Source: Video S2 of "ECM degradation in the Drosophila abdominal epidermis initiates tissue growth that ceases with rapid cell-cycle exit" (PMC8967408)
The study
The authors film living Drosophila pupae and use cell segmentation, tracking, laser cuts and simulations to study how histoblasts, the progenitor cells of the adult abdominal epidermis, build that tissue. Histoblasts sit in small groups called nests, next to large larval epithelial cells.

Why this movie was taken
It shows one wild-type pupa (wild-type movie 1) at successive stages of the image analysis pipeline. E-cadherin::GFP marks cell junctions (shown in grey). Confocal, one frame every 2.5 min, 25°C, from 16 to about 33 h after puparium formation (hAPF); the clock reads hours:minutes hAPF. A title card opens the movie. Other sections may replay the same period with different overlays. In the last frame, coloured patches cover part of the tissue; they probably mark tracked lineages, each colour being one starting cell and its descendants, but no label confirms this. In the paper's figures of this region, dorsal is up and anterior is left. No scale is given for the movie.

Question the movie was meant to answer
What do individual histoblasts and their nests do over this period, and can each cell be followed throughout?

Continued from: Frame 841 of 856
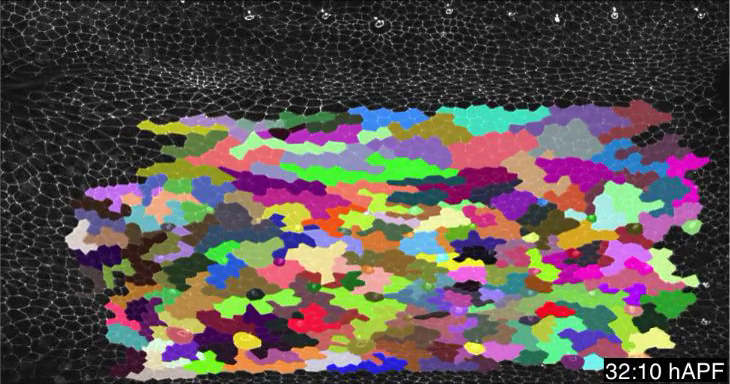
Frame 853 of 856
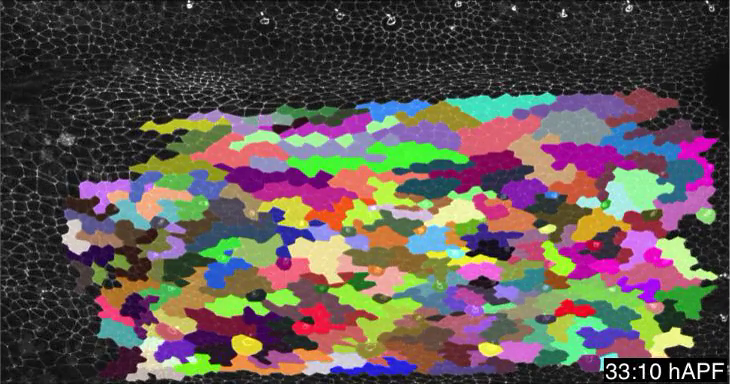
The histoblast sheet now stretches from both ends as the fused segment keeps remodelling. The lateral ends of the central and posterior families, which had been holding or drifting dorsally, shift laterally, while their dorsal ends continue dorsally. Central and posterior families lengthen by about 4–6%, the most anterior by 2–4%. Opposite movements cannot come from uniform drift, so this is real deformation, probably apical expansion under tension.

The block also deepens by about 5% dorsally but little laterally, because its anterior margin tilts anteriorly there. The neighbour's dorsal bristle foci move the same way and its lateral ones slightly posteriorly, suggesting some shared rotation. The narrow-celled band thins further and its cells look more drawn out, fitting a boundary that compacts or folds and restrains the anterior families.

Neighbour exchange becomes visible in one strip-like anterior family. Its cells turn diamond-shaped, and by 33:10 one has separated, apparently because families on its anterior and posterior sides meet in the gap. Such exchange would lengthen tissue dorsoventrally, although segmentation at pinched contacts could exaggerate it. Elsewhere families keep their neighbours, bristle-like families stay round, and no division or loss is evident.

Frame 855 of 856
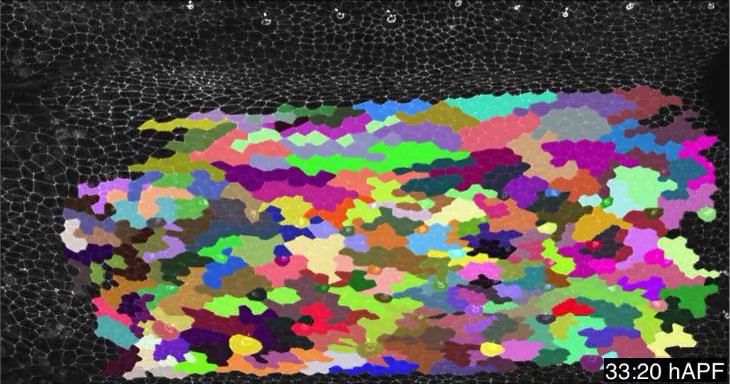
The histoblast sheet changes little in these last ten minutes, ending as a continuous epithelium at 33:20 hAPF. The anterior edge of the labelled families and the neighbouring segment's dorsal bristle foci shift slightly anteriorly together, so this is probably shared movement. Any further stretch is too small to separate from drift. No division or loss is evident, but the breaking anterior family is now in several separate pieces with its neighbouring families touching between them, so local exchange continues even late.

The final families suggest when bristle fate separates. Some probable bristle cells form round patches of their own, whereas others, with bright E-cadherin foci, sit at the end of larger families of ordinary-looking cells. If each patch is one lineage, some founders at 16:00 were still able to yield both bristle and epidermal cells, while others gave only the round type.

Family areas also differ greatly, but stretching contributes, so area alone cannot give descendant number. Tracking therefore reaches the end for much of the anterior nest, but not for its dorsal front or the posterior nest.

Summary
Histoblasts replace larval cells within a sheet whose E-cadherin outlines remain continuous. At 16:00 hAPF the two dorsal nests are islands; they meet along most of their edge by 18:30 and their seam is hard to see by 20:00. Larval apices shrink and vanish, probably by constriction and basal exit, while histoblasts divide and spread. Marked divisions stay common until about 29:00 and are rare after 32:00. The dorsal front leaves view between 27:30 and 29:00, as neighbouring-segment histoblasts fuse with the sheet.

From 25:00 to about 28:00 the sheet expands while typical apices hardly change, so added cells supply much of the area. Afterwards apices enlarge by roughly 40%, so growth or stretch takes over. From 16:00 to 33:20, the labelled block lengthens nearly five-fold dorsoventrally but only about two-fold along the anterior–posterior axis, assuming constant magnification and my inferred orientation. Families stay mostly coherent, although one anterior family begins to break up by 33:10. Probable bristle cells appear from about 21:30, and a narrow-celled anterior band compacts after 30:30. The movie shows these deformations but not the forces behind them.

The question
The movie answers this partly. The nests' fate is clear: they fuse, displace or replace larval cells, and join neighbouring segments (frames 31–299). Individual histoblasts divide, change apical shape and mostly keep their descendants together. Identities and marked daughters appear in frames 361–569, and families in frames 647–855.

Not every cell is followed throughout. Retained families cover much of the anterior nest, but not its dorsal tip or the posterior nest, and lineages not fully accounted for were excluded. Lateral, rounded and dorsal-edge cells are therefore poorly sampled. Two small families disappear, by about 21:00 and 26:50, probably by delamination or tracking loss. Descendant counts and tracking accuracy cannot be judged by eye.

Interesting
1. Some larval cells vanish by 20:35 while still surrounded by larval cells. Other work also describes early, isolated larval deaths, with clustered deaths later (PMC11472926). Local contact with histoblasts may be unnecessary, although longer-range tension could contribute. Loss is fairly certain; its trigger is not. Image depth with a live caspase reporter, and block histoblast expansion.

2. Anterior families become long strips, and one starts to separate into pieces, while many central and posterior ones stay compact; the posterior edge remains smooth. Tension, neighbour exchange or oriented division may differ across the segment, with a compartment boundary limiting mixing. The pattern is clear, its cause uncertain. Measure these per family, mark engrailed cells, and compare recoil after laser cuts along both axes.

3. At 33:20 some bristle-like cells form their own small patches, whereas others sit with ordinary-looking relatives. Another movie of this study labels sensory organ precursors in similar regular rows, which supports their identity. Bristle fate may separate at different division histories, but patches could include adjacent families or segmentation errors. Confidence is moderate for identity, lower for timing. Combine a neuralized reporter with tracking, then check identified lineages using socket and shaft markers.

